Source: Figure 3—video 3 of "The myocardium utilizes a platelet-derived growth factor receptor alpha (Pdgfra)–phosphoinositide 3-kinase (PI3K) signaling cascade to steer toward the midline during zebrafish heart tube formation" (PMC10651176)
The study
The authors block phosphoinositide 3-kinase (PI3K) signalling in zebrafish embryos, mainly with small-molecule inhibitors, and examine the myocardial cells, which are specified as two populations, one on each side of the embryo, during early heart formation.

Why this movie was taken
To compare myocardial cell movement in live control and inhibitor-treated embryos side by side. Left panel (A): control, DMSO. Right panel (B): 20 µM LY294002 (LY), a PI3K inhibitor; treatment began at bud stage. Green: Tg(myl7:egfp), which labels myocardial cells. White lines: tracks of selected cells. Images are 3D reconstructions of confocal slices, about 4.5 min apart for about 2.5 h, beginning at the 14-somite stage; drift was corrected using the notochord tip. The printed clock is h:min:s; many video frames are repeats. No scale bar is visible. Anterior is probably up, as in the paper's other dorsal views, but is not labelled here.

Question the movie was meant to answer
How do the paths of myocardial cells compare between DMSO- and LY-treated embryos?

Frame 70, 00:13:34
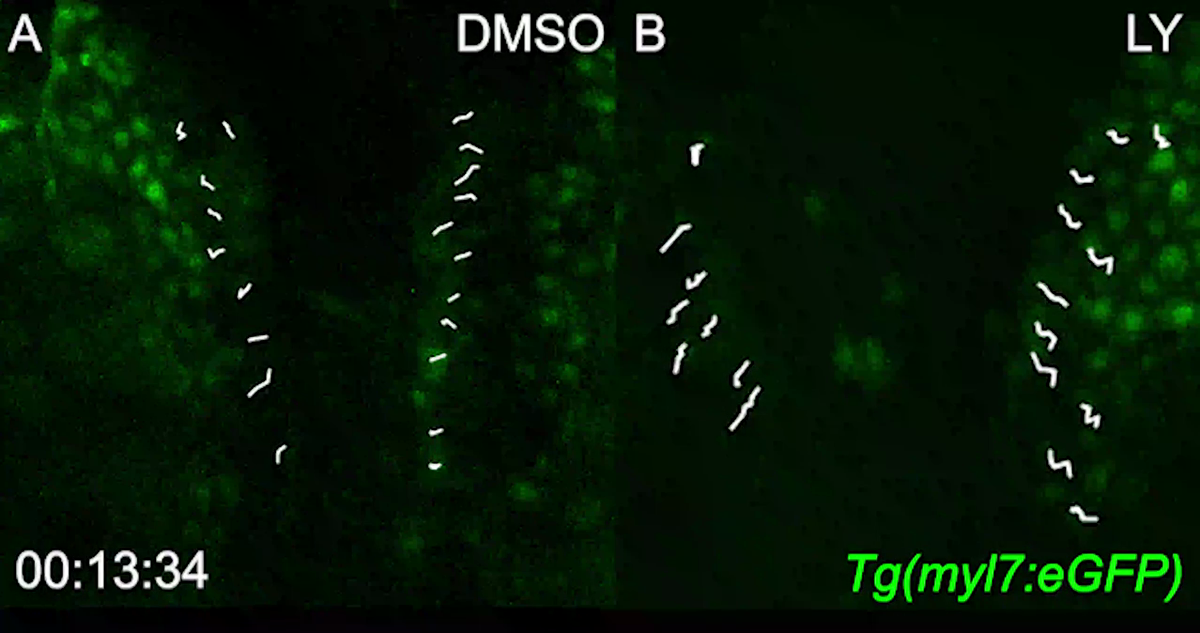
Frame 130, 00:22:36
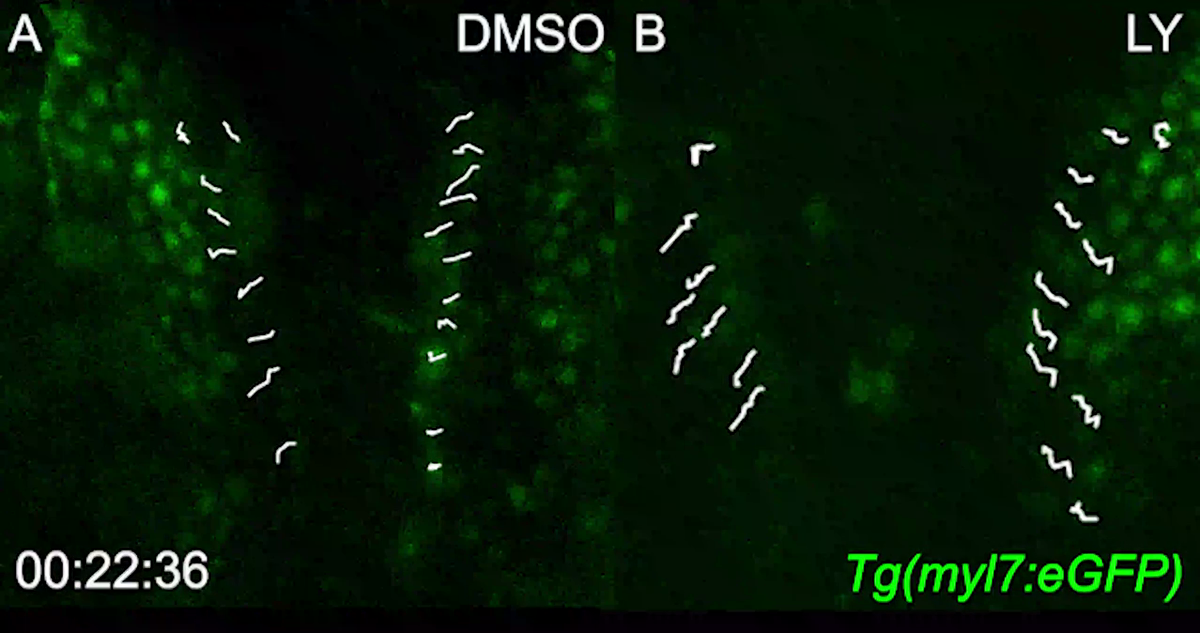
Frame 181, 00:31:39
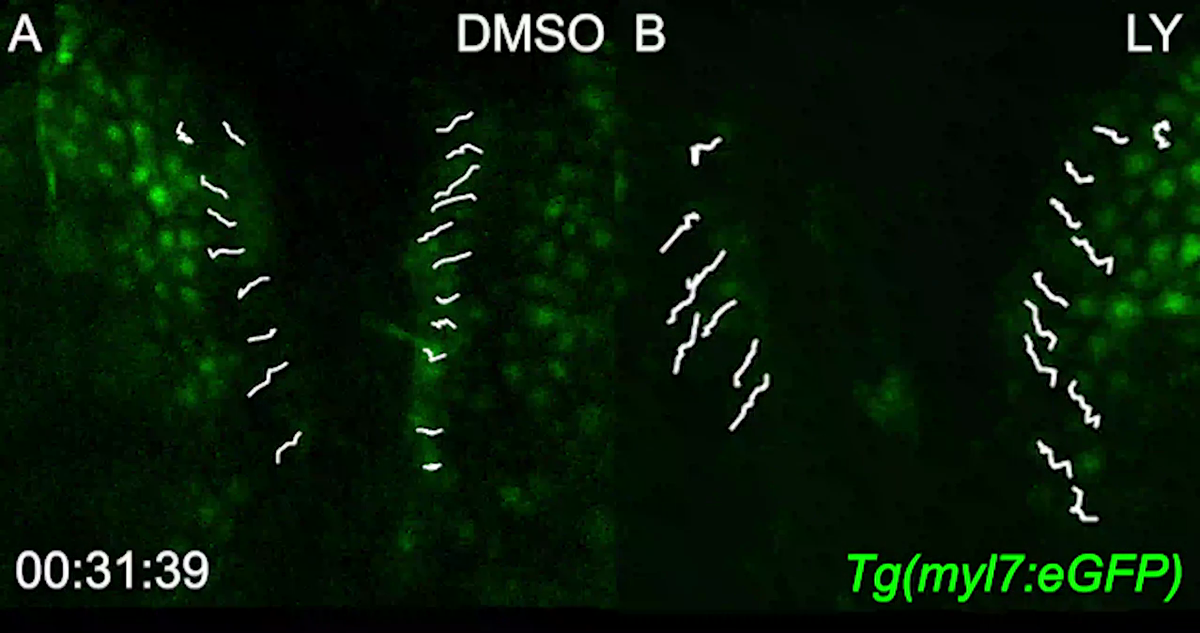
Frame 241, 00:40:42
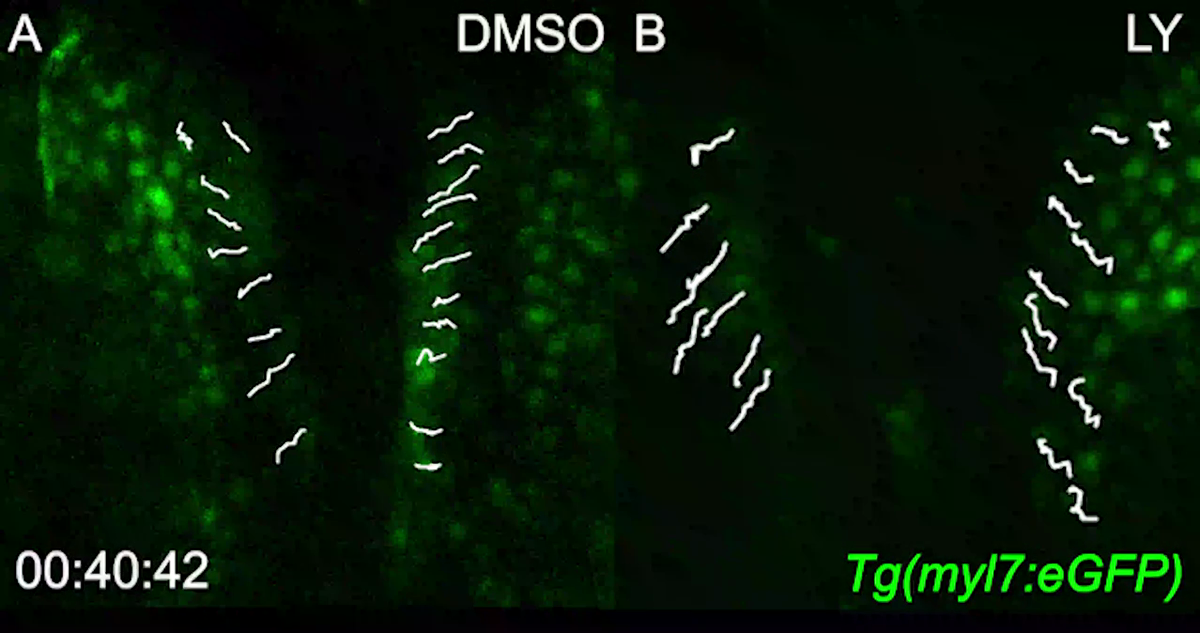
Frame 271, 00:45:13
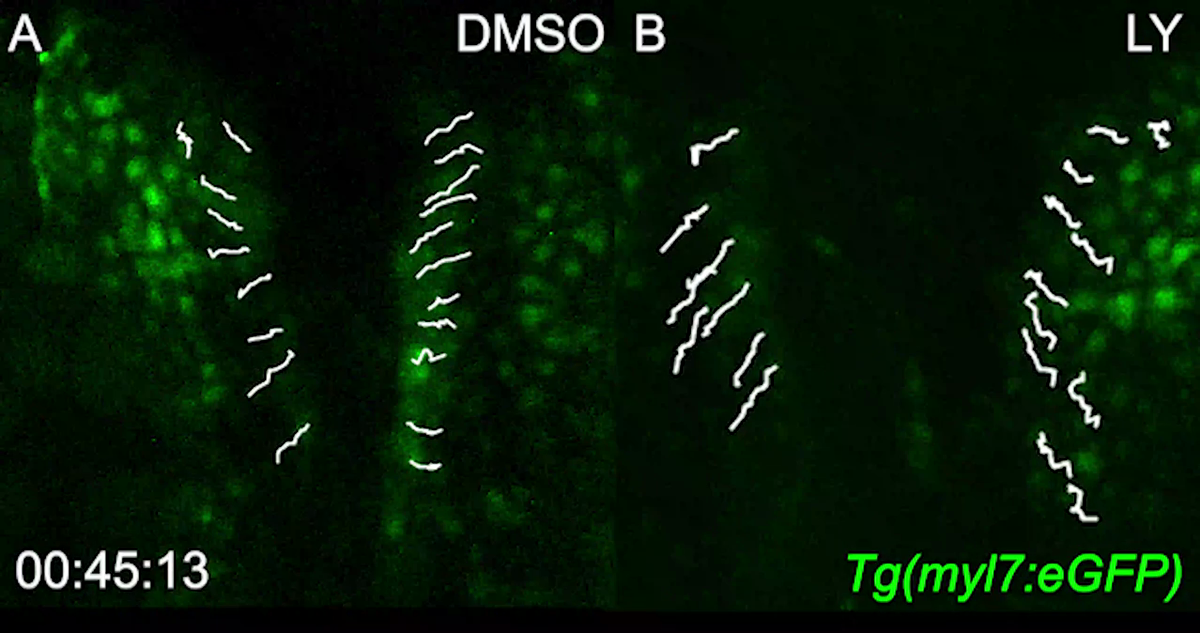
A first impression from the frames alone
The dimmer LY sheet keeps near-parallel paths but on a rotated heading. Most accumulated tracks on this side run diagonally forward and inward, roughly parallel to one another, although individual late steps are patchy. This suggests that collective coherence may partly survive PI3K inhibition while the shared direction is turned. That is a different defect from poor coordination. The opposite LY side has more kinked, less uniform paths, so the two sides may differ in kind.

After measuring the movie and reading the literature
PI3K-blocked heart cells veer forward in parallel
In one fish embryo with PI3K blocked, all 8 tracked heart muscle cells on the dim side moved forward and inward along near-parallel paths, a behaviour the source paper already reports.

Limits first. One LY embryo could be measured; the two extra movies opened show the same embryos. No fixed landmark was found, so the embryo axis could not be realigned and residual drift is not excluded. Cause and mechanism were not tested.

The observation holds. All 8 of 8 dim-side LY tracks end forward and medial of their start, as do 9 of 11 on the other LY side, against 4 of 9 and 5 of 11 in DMSO. The dim-side heading is 44 degrees with R 0.97; it is tightest in the first 48 minutes and weaker late (R 0.84). Track-free GFP of the same embryo gives a similar direction, though that method disagreed with the tracks on DMSO-left.

Does coordination survive? Neighbour alignment on the dim side is 0.88, within 0.85-0.89 for DMSO, so the first reader's refutation by low neighbour correlation is not met. But when each cell's steps are shuffled in time, most of the alignment remains: 0.84 overall (p=0.036), and 0.94 against an observed 0.93 early (p=0.85). What is seen is a shared steady heading, with little evidence of moment-to-moment coordination on that side. The DMSO sides behave similarly early.

Is the heading 'rotated'? Both LY sides veer forward, which excludes a tilted view. DMSO cells go backward at the top and forward at the bottom as the ring closes, so the sign-free angle is 43 degrees on DMSO-left, no different from 44 on the dim LY side. Dim-side medial displacement is also not below DMSO-left. The distinctive feature here is a forward component common to both LY sides. It appears across all five GFP bands, medial and lateral, so part may be frame drift; a midline cluster moving backward is motile and cannot exclude this. The paper's multi-embryo averages show reduced medial velocity with unchanged absolute antero-posterior velocity.

The two LY sides do not clearly differ in kind: headings 7 degrees apart (p=0.58), equal early order, and only an uncorrected p=0.02 for overall R.

Nothing important is new. The paper states that PI3K-inhibited cells show 'coherent, coordinated movement' in 'an angular anterior direction' and plots angles for 125 cells in six LY embryos. The opened predecessor, PMC5298878, reports coherent movement with lost medial steering in pdgfra mutants.

Verdict: observation confirmed in one embryo; the steering reading is partly supported; the side-difference reading is not supported; already in the source paper.

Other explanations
1. Residual anterior drift of the notochord-referenced frame. For: the forward part is mostly common to both LY sides (+60 px, half-difference 14); all five medial-lateral bands of LY GFP patches move forward on average, which corrects my earlier by-eye claim that lateral LY cells do not; side-to-side step correlation in y is 0.39 (0.33 detrended), DMSO 0.74 (0.54). Against: band speeds are unequal (0.48-1.98 px/step early) and a midline cluster goes 68 px backward, but it is motile and no landmark. Drift as sole cause of the forward part about 15%; a partial share about 50%.
2. Rotated view. Against: it would send one side forward and the other backward; both go forward. About 3%.
3. The two LY sides differ in kind. For: R 0.97 vs 0.88, uncorrected p=0.02; neighbour cosine 0.88 vs 0.81 and GFP 0.54-0.66 vs 0.44-0.47. Against: heading p=0.58, early R 0.98 vs 0.96, position-matched R 0.97 vs 0.91, DMSO sides differ more (0.68, 0.92), and beyond-heading alignment is if anything stronger on the right. About 7%.
4. Developmental delay. For: fewer somites and shorter axis in LY at 20 hpf. Against: movies begin at 14 somites, and early DMSO motion is the more medial. About 10%.
5. Selected cells. Against: unselected GFP patches give a similar heading. About 5%.

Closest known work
PMC10651176 (source, opened): same embryo, same tracks, same conclusion of coherent but misdirected movement. Left over: a neighbour-alignment value and a side split from one embryo, which change no conclusion.
PMC5298878 (opened): pdgfra (ref) mutants show 'similar patterns of coherent movement', unchanged antero-posterior velocity and lost medial velocity. Differs: upstream receptor mutant, starts at 16 somites, stronger medial loss.
PMC5374395 and PMC10560569: search abstracts only, not opened; related fusion and convergence defects.
Holtzman 2007: known only as cited in PMC5298878.

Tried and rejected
First tip-linking tracker lost tips on several tracks, replaced by time-stamped path tracing. Its smoothed straightness (0.93 LY-left, 0.90 LY-right, 0.93 and 0.90 DMSO) shows no treatment difference, whereas the paper's raw efficiency is lower in LY (Fig. 3F): tracing hides backtracking, so my straightness is not evidence of normal paths.
First patch-matching run gave no output; rerun in a check. Its DMSO-left median heading (-32 deg, outward at 49-99 min) disagrees with tracks (-1), so GFP headings are weak support.
GFP streak as a fixed landmark: unusable. By-eye claim about lateral LY cells: withdrawn after measurement. Early dim-side coordination beyond shared heading: not found. Side difference in kind: not supported.

